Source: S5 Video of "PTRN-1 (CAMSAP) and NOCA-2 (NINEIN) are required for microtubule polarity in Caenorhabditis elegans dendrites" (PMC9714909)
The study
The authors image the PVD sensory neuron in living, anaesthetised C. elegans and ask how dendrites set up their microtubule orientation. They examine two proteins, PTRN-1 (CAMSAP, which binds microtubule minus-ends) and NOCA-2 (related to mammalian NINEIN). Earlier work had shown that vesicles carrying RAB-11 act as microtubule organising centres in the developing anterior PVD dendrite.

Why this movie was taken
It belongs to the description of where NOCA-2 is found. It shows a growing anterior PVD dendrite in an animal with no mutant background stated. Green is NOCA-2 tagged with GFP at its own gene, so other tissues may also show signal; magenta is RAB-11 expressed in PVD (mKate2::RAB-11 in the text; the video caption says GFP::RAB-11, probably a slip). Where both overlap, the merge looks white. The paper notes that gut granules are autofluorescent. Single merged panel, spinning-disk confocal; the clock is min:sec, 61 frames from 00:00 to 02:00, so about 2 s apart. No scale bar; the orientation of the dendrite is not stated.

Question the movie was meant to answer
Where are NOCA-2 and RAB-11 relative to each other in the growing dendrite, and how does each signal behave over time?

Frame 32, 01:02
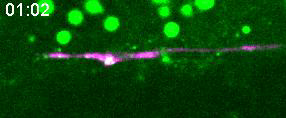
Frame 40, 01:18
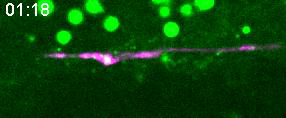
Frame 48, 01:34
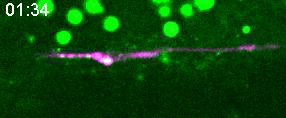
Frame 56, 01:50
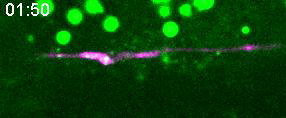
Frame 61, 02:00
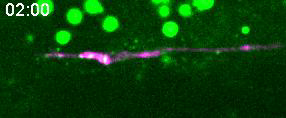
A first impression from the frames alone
RAB-11 membrane leaves a spot while NOCA-2 stays behind. Seen: at 01:38-01:42 a RAB-11 body stretches away from this spot and joins the arm. The spot stays near its place, loses RAB-11 and looks relatively richer in NOCA-2 through about 01:50. Known: earlier work treats RAB-11 vesicles as the organising centre, so a NOCA-2 protein there would be expected to ride with them. Inference: NOCA-2 may be held by something other than bulk RAB-11 membrane, such as a microtubule minus end or a tethered vesicle subset, so that membrane can leave while a NOCA-2 site remains. Alternatives are two overlapping vesicles parting, or faster bleaching of the RAB-11 label.

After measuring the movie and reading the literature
A RAB-11 body visits a NOCA-2 spot
In one event in one growing worm dendrite, a RAB-11 membrane body came out of the main vesicle cluster, touched a small spot that already carried RAB-11 and usually NOCA-2, and went back with some NOCA-2 of its own, so the spot was not stripped but returned to its earlier RAB-11 level.

What cannot be tested comes first. This is one event in one compressed, merged movie. No other movie opened carries this label pair (0 of 3), and nothing here shows microtubules or membrane fusion.

The first reader saw a small spot between the dendrite tip and the vesicle cluster lose RAB-11 while keeping NOCA-2, and suggested that NOCA-2 is held there by something other than RAB-11 membrane. The local change is real. With bleaching corrected, RAB-11 at the spot falls from 171 to 130 grey levels after frames 48-51 (p=0.003), while NOCA-2 goes from 68 to 65 (p=0.48). NOCA-2 fades slightly faster than RAB-11, so bleaching is not the cause, and drift is under one pixel.

The reader's window opened too late. In frames 43-46 RAB-11 at the spot is already 126, the same as afterwards (p=0.52). A bright RAB-11 body then leaves the cluster arm, moves tipward, rests against the spot in frame 49 and goes back. The spot gained a neighbour and lost it. It was not stripped: its RAB-11 stays above the shaft, 141 against 82.

The departing membrane also carries NOCA-2. In 3 of 3 frames from contact until merging (49-51), the body is separated from the arm and has its own green peak, 81-101 high, against a largest shaft maximum of 76. Later peaks may belong to the arm.

Some measurements go against me. A NOCA-2 peak at the spot is found in 3 of 4 pre-visit frames and is missing in frame 47, when the body carries one; from frame 48 it is found in 14 of 14. The body may therefore have delivered NOCA-2. The rise from before to after is not significant (p=0.14). The body is also NOCA-2-sparse on average during contact, and a second departure at frames 40-43 again leaves NOCA-2 at the spot, although a green peak moves off as well.

I favour two RAB-11 carriers that overlap for about eight to ten seconds, at 75%, with fusion and exchange next at 16%. That there are two compartments is inferred. A non-membrane tether is not needed and was not tested directly.

The paper uses this movie for colocalisation and says some RAB-11 puncta lack obvious NOCA-2. Its S7A stills could not be opened. Liang et al. already show RAB-11 and gamma-tubulin complexes moving together in this growth cone. What is left as new is one undescribed visit, of an ordinary kind.

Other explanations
1. Fusion then fission, or kiss-and-run, with the body delivering or sharing NOCA-2 (about 16%). For: no spot NOCA-2 peak at f47 while the body has one at x 68 (height 88); higher spot NOCA-2 at f52-54; magenta bridge at f50 and f52. Against: NOCA-2 gain not significant (p=0.14); a bridge is expected from overlap; no fusion marker. Untested.
2. NOCA-2 held by something other than RAB-11 membrane, such as a microtubule minus end (about 5%). For: NOCA-2 is flat while RAB-11 drops, and the body is NOCA-2-sparse at contact. Against: RAB-11 only returns to its pre-visit level, stays above shaft (141 vs 82), and the leaving body carries a NOCA-2 peak in 3 of 3 frames. No microtubule label, so no direct test.
3. Focus, saturation or compression artefact (about 3%). For: RAB-11 near 255 in the body, subsampled colour, NOCA-2 flicker at f44 and f47. Against: a coherent in-and-out path over about nine frames.
4. Faster RAB-11 bleaching (under 1%). Against: NOCA-2 fades slightly faster, and the change rises then falls locally.

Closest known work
Nearest: PMC7375809, Liang et al. 2020 (opened at passages). Same: RAB-11.1 endosomes and GIP-2 (gamma-TuRC) move together in the PVD growth cone, as mobile foci driven by kinesin-1 and clustered by dynein. Differs: GIP-2 rather than NOCA-2; no visit to a spot found in the passages read.
PMC9714909 (opened): NOCA-2 has dynamics similar to GIP-2 and RAB-11 and colocalises with RAB-11, with some RAB-11 puncta lacking it. Differs: the event is not described.
PMC9359993, FERARI (opened at passages): Rab11 vesicles kiss and run on sorting endosomes in the worm intestine. Differs: tissue and partner; fusion untested here.
PMC4608005, NOCA-1 with gamma-tubulin: search result only, not opened.
Left as new: one undescribed visit of one RAB-11 body to one double-labelled spot.

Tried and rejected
- Bleaching as cause: wrong order. Drift: under 1 px. Repeated frames: none.
- Single-pixel colour ratios: dropped because of 2x2 chroma subsampling.
- Body free of NOCA-2: rejected, own peak in 3 of 3 frames f49-51, though sparse on average at f48-50.
- My earlier claim of a NOCA-2 peak tracked from x 72 to 84: narrowed to f49-51, because at f52-53 no RAB-11 dip separates body and arm.
- My earlier claim that the spot is double-labelled throughout f43-46: narrowed to 3 of 4 frames by NOCA-2 peak.
- Second departure, f40-43: RAB-11 at x 60 falls from 217 to 148 while NOCA-2 goes from 78 to 94. This resembles the first reader's claim, but a NOCA-2 peak (104, x 68) also moves off in f41.
- S2-S4 kymographs: mobile foci, wrong label pairs.

